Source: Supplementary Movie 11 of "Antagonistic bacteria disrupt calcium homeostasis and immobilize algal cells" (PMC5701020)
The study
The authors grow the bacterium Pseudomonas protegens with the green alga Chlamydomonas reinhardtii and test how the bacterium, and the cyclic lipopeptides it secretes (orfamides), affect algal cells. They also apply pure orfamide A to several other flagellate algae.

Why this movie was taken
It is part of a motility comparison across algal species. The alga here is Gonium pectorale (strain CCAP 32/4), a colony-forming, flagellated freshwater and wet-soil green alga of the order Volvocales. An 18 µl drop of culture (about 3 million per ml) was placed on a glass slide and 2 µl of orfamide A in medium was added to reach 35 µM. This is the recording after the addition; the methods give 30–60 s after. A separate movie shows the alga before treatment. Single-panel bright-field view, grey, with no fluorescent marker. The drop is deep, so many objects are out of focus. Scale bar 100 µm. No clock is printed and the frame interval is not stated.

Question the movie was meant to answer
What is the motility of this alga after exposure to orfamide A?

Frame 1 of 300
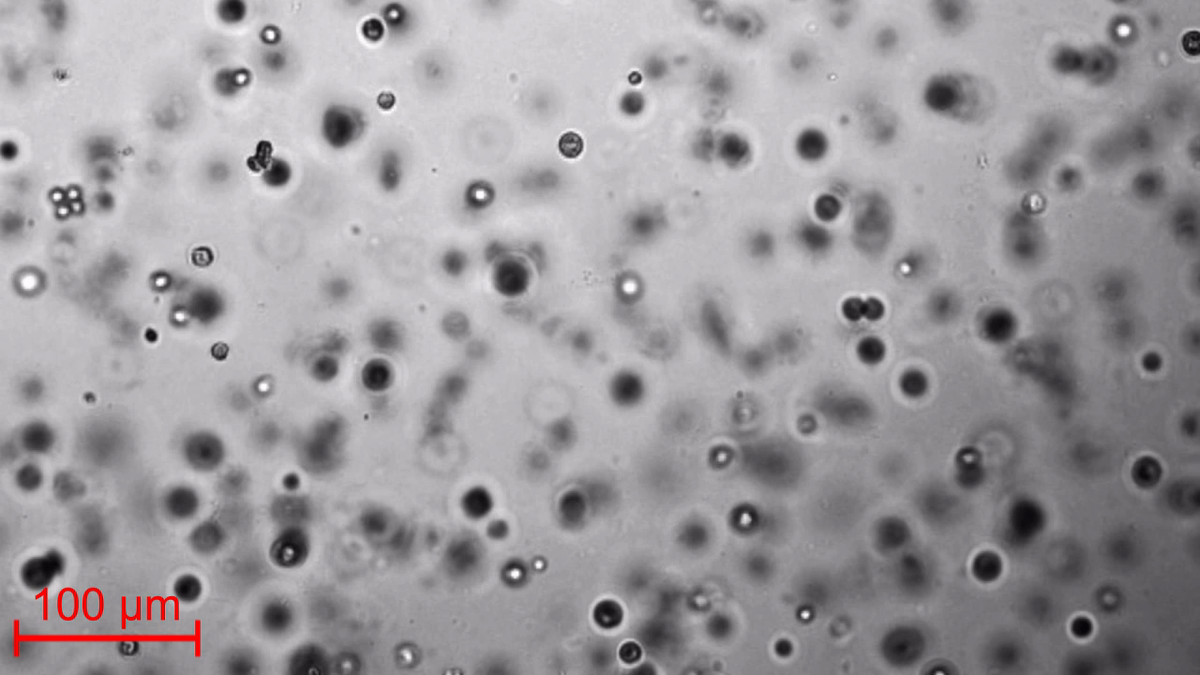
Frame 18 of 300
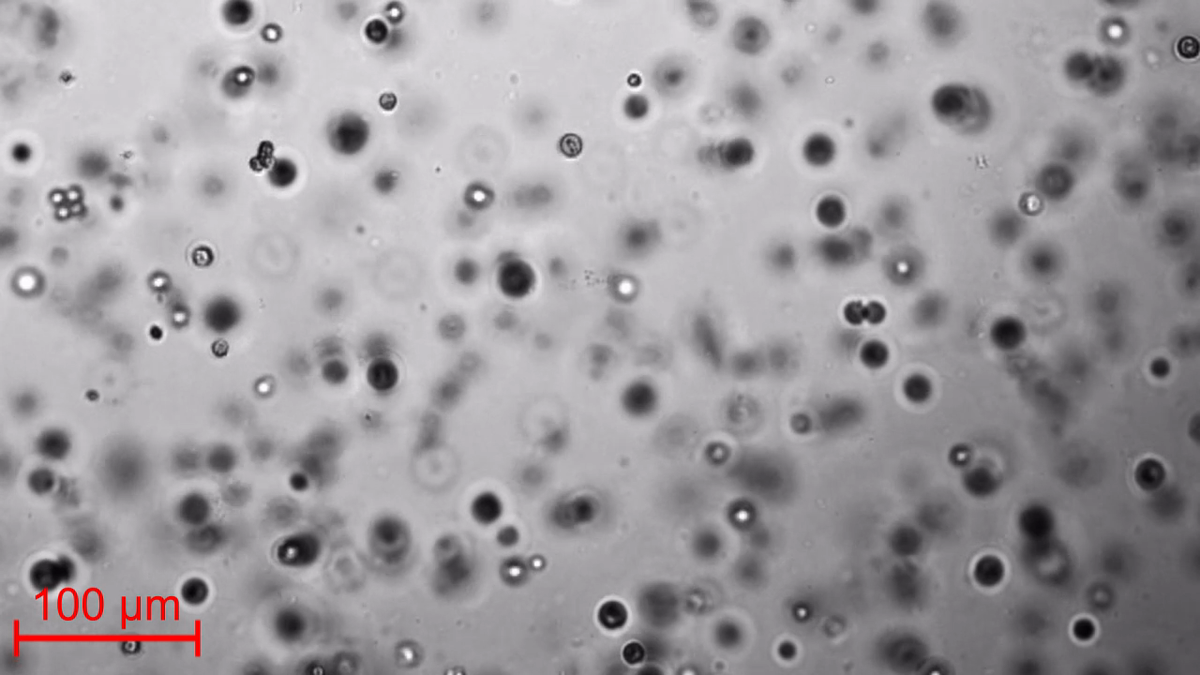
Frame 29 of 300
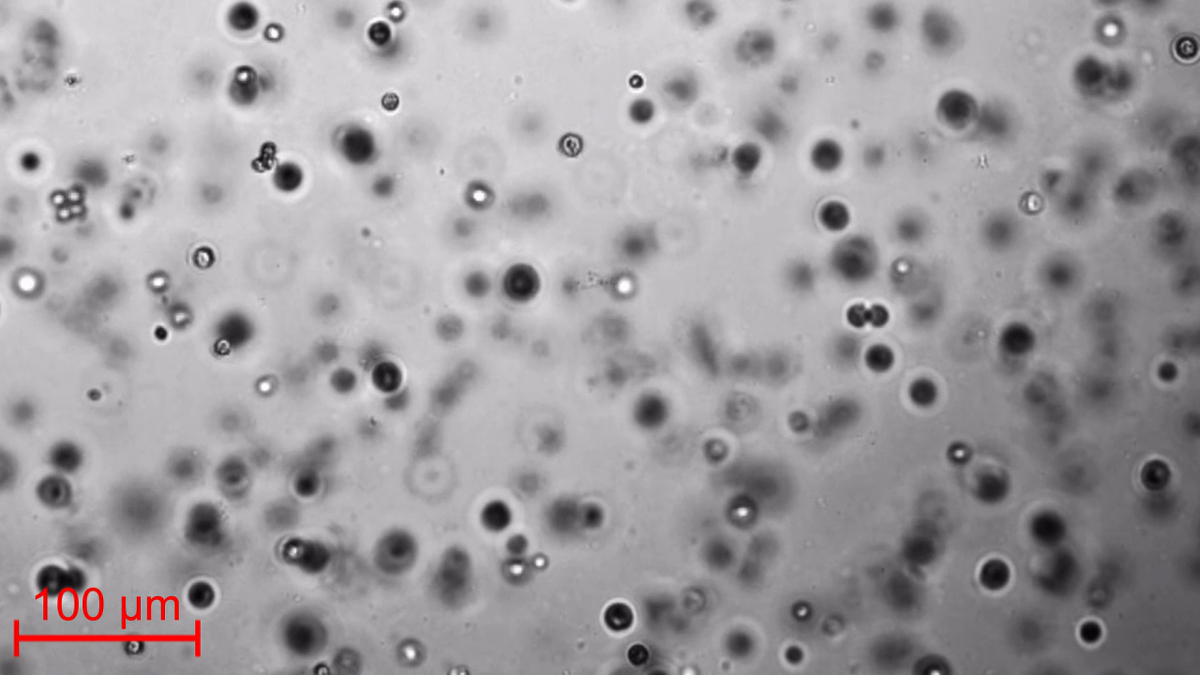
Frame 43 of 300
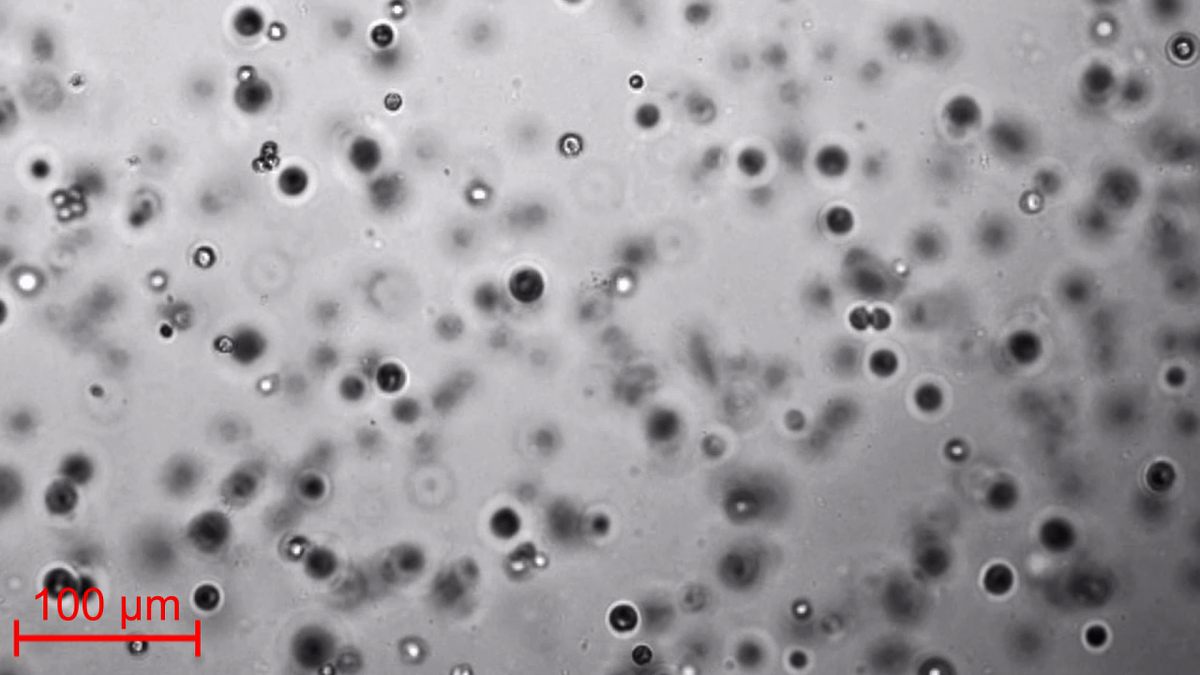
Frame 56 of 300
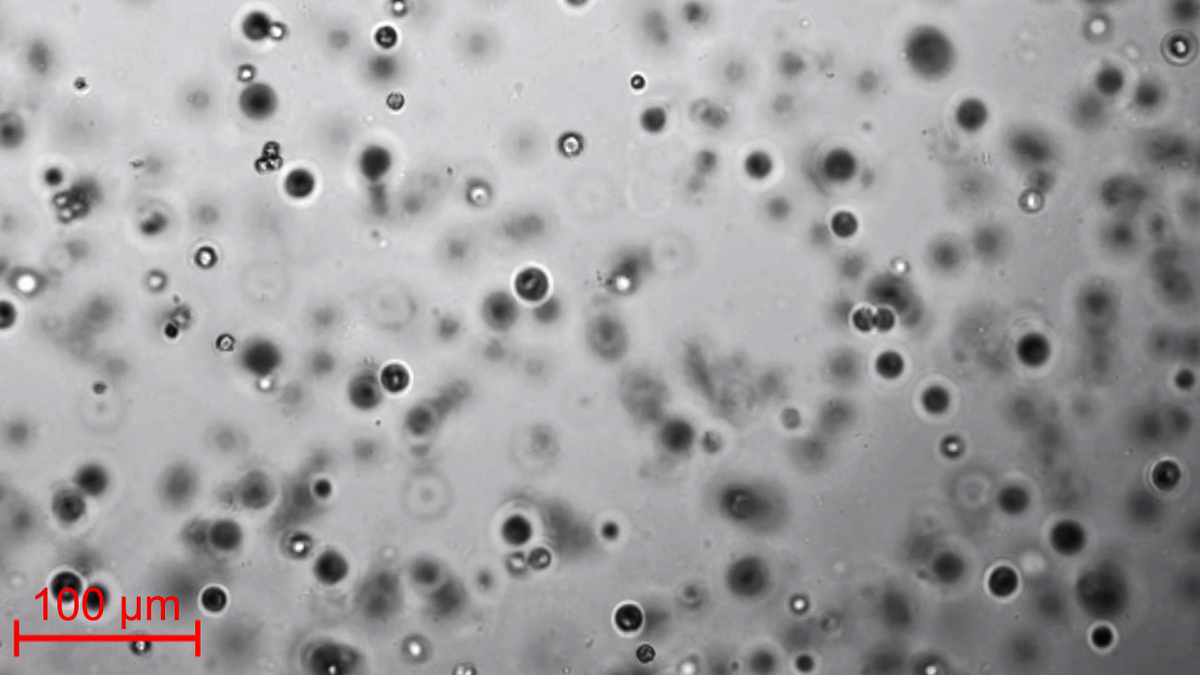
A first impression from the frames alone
A blurred 'round cell' followed from the first frame resolves into a compact multicelled cluster that stayed together under orfamide A. Seen: one dark, round, blurred body can be followed almost continuously from frame 1. It darkens and sharpens from about 94 to 206. From about 240 to 300 it is a sharp, mulberry-like cluster roughly 20 µm across with at least four lobes. The lobes touch, unlike the spaced cells of the neat group of four. It tips slowly but shows no fast spin or self-driven path. Inference: at least one multicelled unit stayed together without useful thrust, and some blurred bodies counted as single cells are groups. 'Mostly single cells' may therefore be biased by looking only near focus. Established knowledge: Gonium divides by multiple fission, so packed lobes could be daughter cells in a mother wall, which might be non-swimming even without treatment. A colony or a random clump is also possible.

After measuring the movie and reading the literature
Drifting algal cell cluster, also present before treatment
One blurred blob really does come into focus as a tight clump of several algal cells that drifts without clear swimming, but two similar slow-moving clumps are seen before the bacterial compound is added, so the clump says little about what the compound does.

Gonium pectorale normally lives as small plates of cells, yet most bodies in this drop look like single round cells. The first reader noticed one blurred 'single cell' resolving into a clump and asked whether a colony had been stalled by orfamide A without falling apart.

The cause cannot be tested here. No cluster is filmed before and after treatment, and wall and flagella are unresolved.

The observation itself is real for this one object. Tracking every frame backwards links the lobed body at frame 300 to the blurred disc at frame 1, with correlation never below 0.982. Near focus it is about 20 by 16 µm with touching lobes. Its gradual sharpening is consistent with settling into the focal plane. In the last 180 frames it turns no more than 6° per five frames, and the method recovers imposed turns on a sharp patch. Larger values while blurred cannot be read safely. It moves faster than the median neighbour, but against 259 measurements of similarly focused bodies the difference is small and inside their spread, on the fast side.

The untreated movie weakens the treatment reading. Movie 10 contains two clusters of this kind, one with about 8-12 visible cells and one nearly a twin. Compact clusters are therefore part of the culture. In focus, all five tracked clusters, three treated and two untreated, turn at the detection floor. Against my reading, both untreated clusters show larger apparent turns while blurred, 6° and 12° per five frames, and one runs faster than its matched neighbours late on. Real motion before treatment is thus not excluded. Circling and helical paths in the untreated projection, missing after treatment, also fit the authors' claim that Gonium loses motility, though the frame intervals are unknown.

A modest counting point survives. Of about 16 bodies that could be classified by eye as they sharpened under orfamide A, about 4 were lobed, one of them only probably, and about 12 were single. Counting blurred discs as cells would miss groups, but most are single.

The likeliest identity, an inference, is a packed daughter or juvenile colony: Gonium divides by multiple fission and its embryos are compact until hatching. Mature colonies are about 40 µm and spin near 0.4 Hz. A clump cannot be excluded.

The source reports lost motility in colony-forming Gonium; none of its six main figures shows this alga, and I found no discussion of clusters. This is a correct observation with a probably ordinary explanation. Filming the same colony before and after treatment would decide.

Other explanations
(1) Colony that was motile and was stopped but left intact by orfamide A, about 18%. For: the paper reports loss of motility; circular and helical paths in Movie 10's projection are absent from Movie 11's; untreated clusters gave larger apparent turns while blurred. Against: in focus, the 2 untreated clusters turn no more than the 3 treated ones, and packed clusters exist untreated. (2) Random clump or palmelloid group, about 9%. For: two- and three-cell contacts occur in the field. Against: similar ~20 µm compact shape in more than one body. (3) Tracking swap or overlap of cells at separate depths, below 2%. Against: correlation at least 0.982; lobes come into focus and move together. No z-stack exists. (4) Clumping induced by orfamide A, below 3%. Against: already one body at frame 1, and 2 clusters before treatment.

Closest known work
Nearest: PMC6560780 (opened, passages), time-lapse of G. pectorale embryogenesis. Packed 8- and 16-cell embryos stay concave or distorted inside the mother wall and flatten at hatching. Same: compact touching-cell unit. Differs: no orfamide, and the embryos are resolved. PMC4844696 (opened): 8- or 16-cell colonies by multiple fission. PMC7616084 (opened): healthy colonies ~40 µm across swim ~40 µm/s and rotate ~0.4 Hz; this body is half that size with no clear spin. PMC5701020 (source, opened): motility loss, no cluster description found. Searches for orfamide or lipopeptide effects on colonial volvocines gave nothing closer. Left as new: only that this movie pair contains such clusters before and after treatment.

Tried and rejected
Tracking swap: rejected. Self-propulsion from the speed excess: not supported after sharpness matching, though the cluster stays on the fast side. Fast spin: none in focus, validated estimator; the blurred stage is unresolved. My first statement that control clusters simply behave alike was narrowed: alike in focus, larger apparent turns while blurred. The track of control cluster B after about frame 98 was discarded because it jumped to another object (correlation 0.66). Sharpness is contaminated when a sharp cell crosses the window. Frame differences were not compared between movies because intervals are unknown. Gallery counts are by eye and approximate.

